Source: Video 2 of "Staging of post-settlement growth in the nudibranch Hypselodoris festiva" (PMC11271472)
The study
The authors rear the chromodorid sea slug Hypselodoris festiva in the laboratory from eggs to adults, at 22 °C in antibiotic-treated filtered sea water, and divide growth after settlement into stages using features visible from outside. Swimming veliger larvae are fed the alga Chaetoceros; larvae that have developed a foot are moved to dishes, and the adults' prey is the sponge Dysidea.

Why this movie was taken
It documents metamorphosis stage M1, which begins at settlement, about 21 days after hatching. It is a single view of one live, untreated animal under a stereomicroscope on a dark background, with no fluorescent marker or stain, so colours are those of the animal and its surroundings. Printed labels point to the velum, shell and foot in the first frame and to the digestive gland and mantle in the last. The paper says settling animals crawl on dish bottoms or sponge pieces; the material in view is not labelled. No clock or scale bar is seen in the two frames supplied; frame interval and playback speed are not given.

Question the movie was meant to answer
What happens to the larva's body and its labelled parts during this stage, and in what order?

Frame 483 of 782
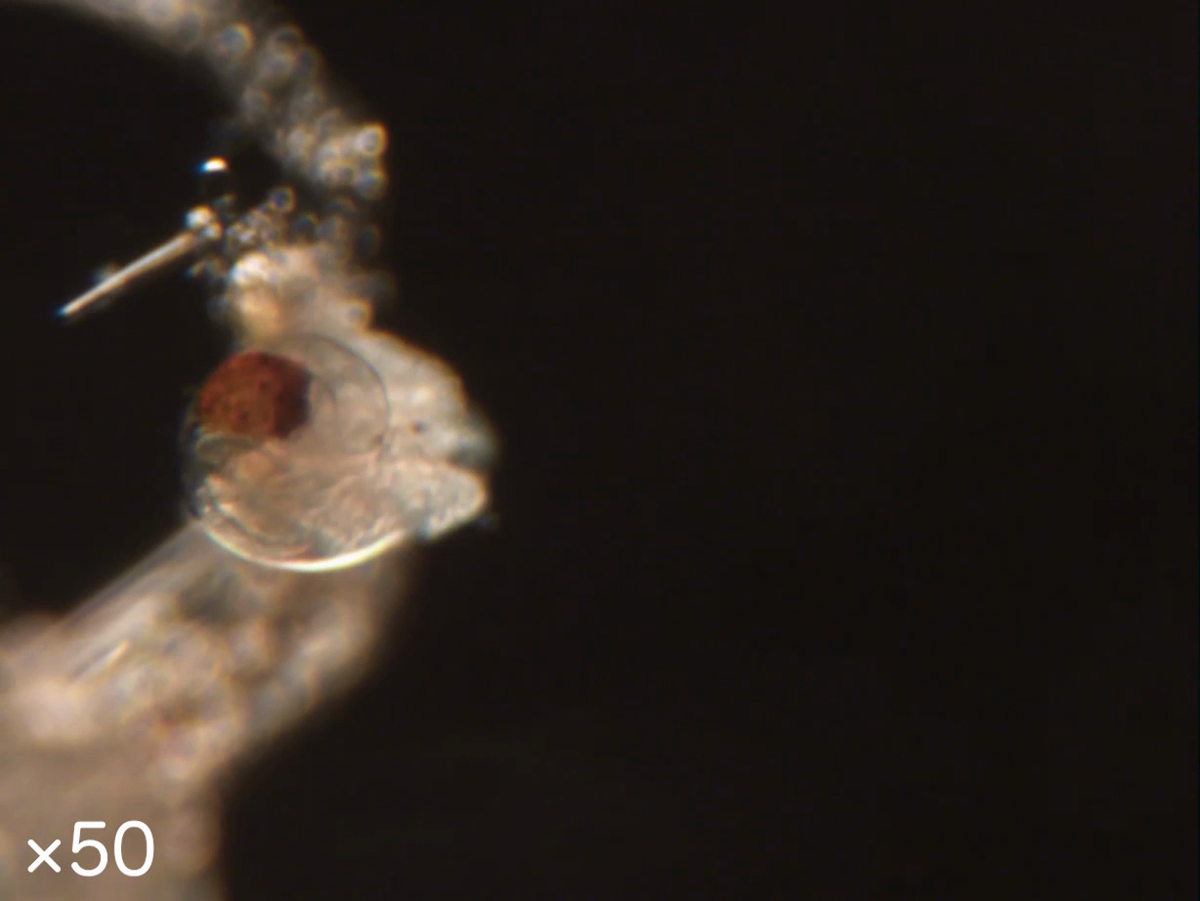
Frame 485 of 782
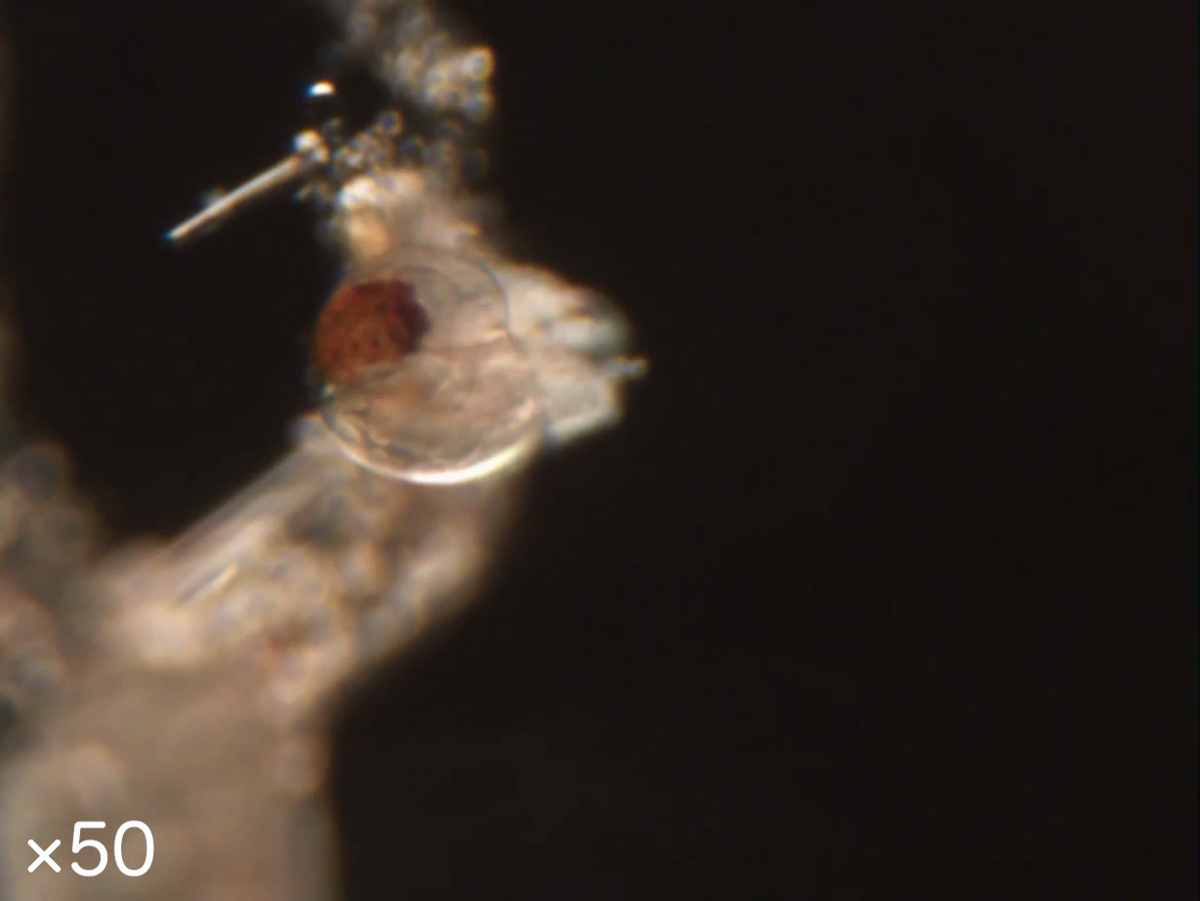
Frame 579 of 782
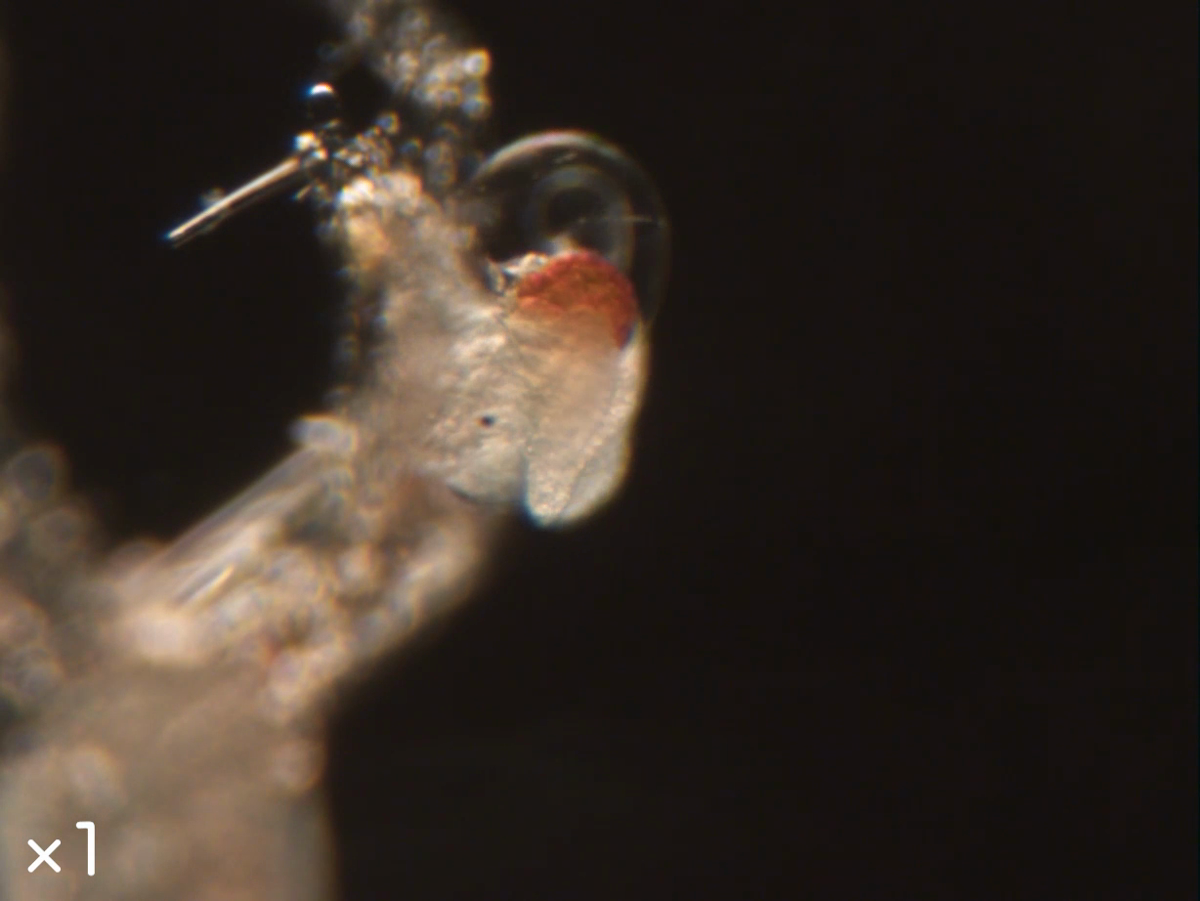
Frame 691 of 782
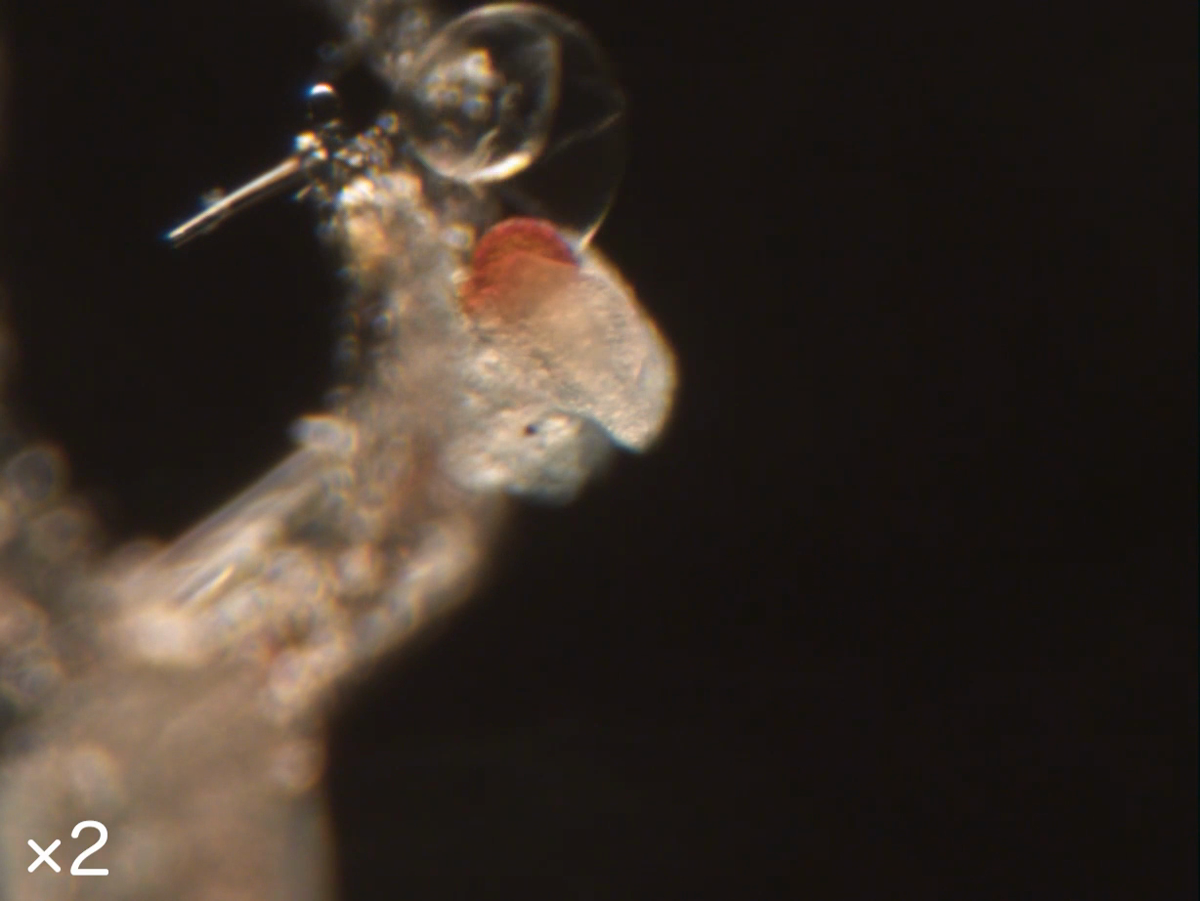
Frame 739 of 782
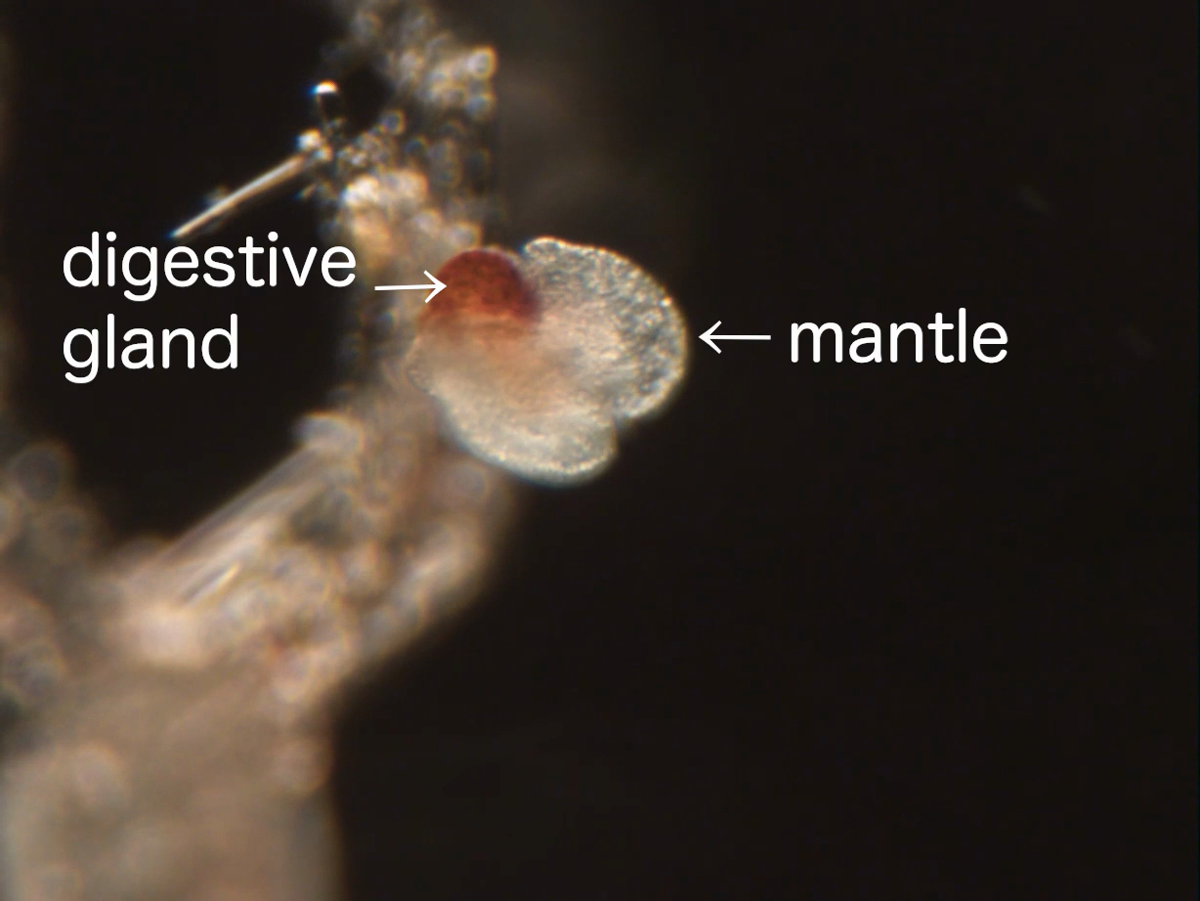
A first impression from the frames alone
A single point holds the shell last, then lets go abruptly. Frames show: from about 612 to 691 tissue beside the gland is drawn into a small peak touching the sliding shell. By 696 the peak has flattened and the shell is a blur out of focus. Inference: a localised adhesion carries tension and breaks quickly, so final release looks mechanical, unlike the gradual retreat of viscera earlier. It could be the last mantle-edge or muscle attachment, or sticky mucus.

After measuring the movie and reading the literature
Larval shell's last visible hold is mantle edge
In one sea slug larva (1 of 1 filmed shedding its shell), a small point of the mantle edge is the last visible link to the shell and lets go between two kept video frames, but the body shows no recoil and another link vanished in footage that is missing from the movie.

What could not be shown comes first. The idea that the last point carries tension was tested by looking for recoil, and none was found. Tissue identity and recurrence cannot be tested here: there is 1 release, in 1 of 1 animal.

A nudibranch larva must leave its shell to become a slug. Here the shell slips off the red digestive gland while the mantle spreads beside it. The mantle edge meets the shell silhouette from about frame 589-605, and a small point sharpens there through 611-661. At 691 it is a bright spike, median brightness 133 against 43-72 earlier, though single placements overlap. At 693 it is gone and the shell is motion-blurred; by 695-697 the shell is out of focus. The sponge holds still within 0.3 px and keeps its sharpness, so the shell really moved.

Four results limit the story. First, tissue 25 to 110 px from the point, and the gland, move 2-3 px at release and 2 px per step afterwards, with no extra motion near the point; the tracker recovers an imposed shift exactly. Second, at 655-661 a forked strand also joins the shell's left lip to the sponge and gland margin; its contrast falls from 23-34 to 6-9 by 691, and the lip may still touch the sponge. Third, 663-689 is a still labelled 'shell is cast off', printed while the shell is still joined, and the mantle jumps 12 px across it. Loss of the strand and the brighter spike both fall across this cut. Fourth, the shell's streaks run sideways as if it tipped away. Playback speed changes and the frame rate is unknown, so 'abrupt' has no value in seconds.

My reading is weak local adhesion of the mantle edge, freed as the shell tipped (about 50%). A lip merely resting on the mantle, or a mucus thread, remain serious rivals. Muscle is unlikely: in another nudibranch the larval retractor inserts deep at the back of the shell.

The source paper describes casting and its order but not the last contact. Figure 1A shows another animal mid-casting with no marked point, and supplementary Figures S2-S3 show no casting. No other movie shows it by legend. Searches found no account, but classical papers were not read. What is left as new is a modest detail of a known event; uncut film of several castings would settle whether it recurs.

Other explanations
1. Geometry (about 22%): the edge-on shell lip rests on or dents the mantle and its bright rim looks like a strand; the shell then tips off. For: the spike continues the shell-wall curve, no recoil, sideways motion. Against: outline drawn outward at 659-691 rather than dented.
2. Mucus or cuticular thread (about 21%). For: similar-looking strand on the left lip, no recoil. Against: base continuous with mantle outline. Unstained footage cannot separate it.
3. Last muscle attachment (about 5%). Against: point is at the mantle edge near the aperture; in Aeolidiella the larval retractor inserts on the dorsoposterior inner protoconch (PMC2822759); the video labels viscera and shell as separate at 349-380.
4. Water flow or handling, or a cut at 691-693 (about 2%). Against: sponge steady; body texture continuous at 691-693 (r 0.86-0.97); motion blur shows real movement. Flow that moves only the free shell is not excluded.

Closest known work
Nearest opened: PMC11271472 (the source). Same: this casting event and its order. Left as new: only that the last visible link in this one animal is a point at the mantle edge, and that no recoil follows its loss. PMC2822759 (Aeolidiella stephanieae, opened at passages): same, larval shell is cast off and the larval retractor inserting on it degenerates; differs, an aeolid, no account of the final contact. PMC12837971 (Elysia crispata rearing, opened): no match for 'shell' or 'cast'. Accounts of Phestilla, Adalaria, Rostanga, Onchidoris and Melibe are cited by the source but were not found or read; they may describe it.

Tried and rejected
Elastic recoil as a sign of tension: tested with an imposed-shift control, none found. Automatic outline timing of the peak: apex jumps between gland and mantle at low thresholds. Tracking a shell mark to tell sliding from pinned contact: inconclusive. Camera shift or refocus: rejected. Time in seconds: no frame rate. Nine searches found no account of the final shell contact (counting each query; the search matches titles and abstracts only, so absence is weak).

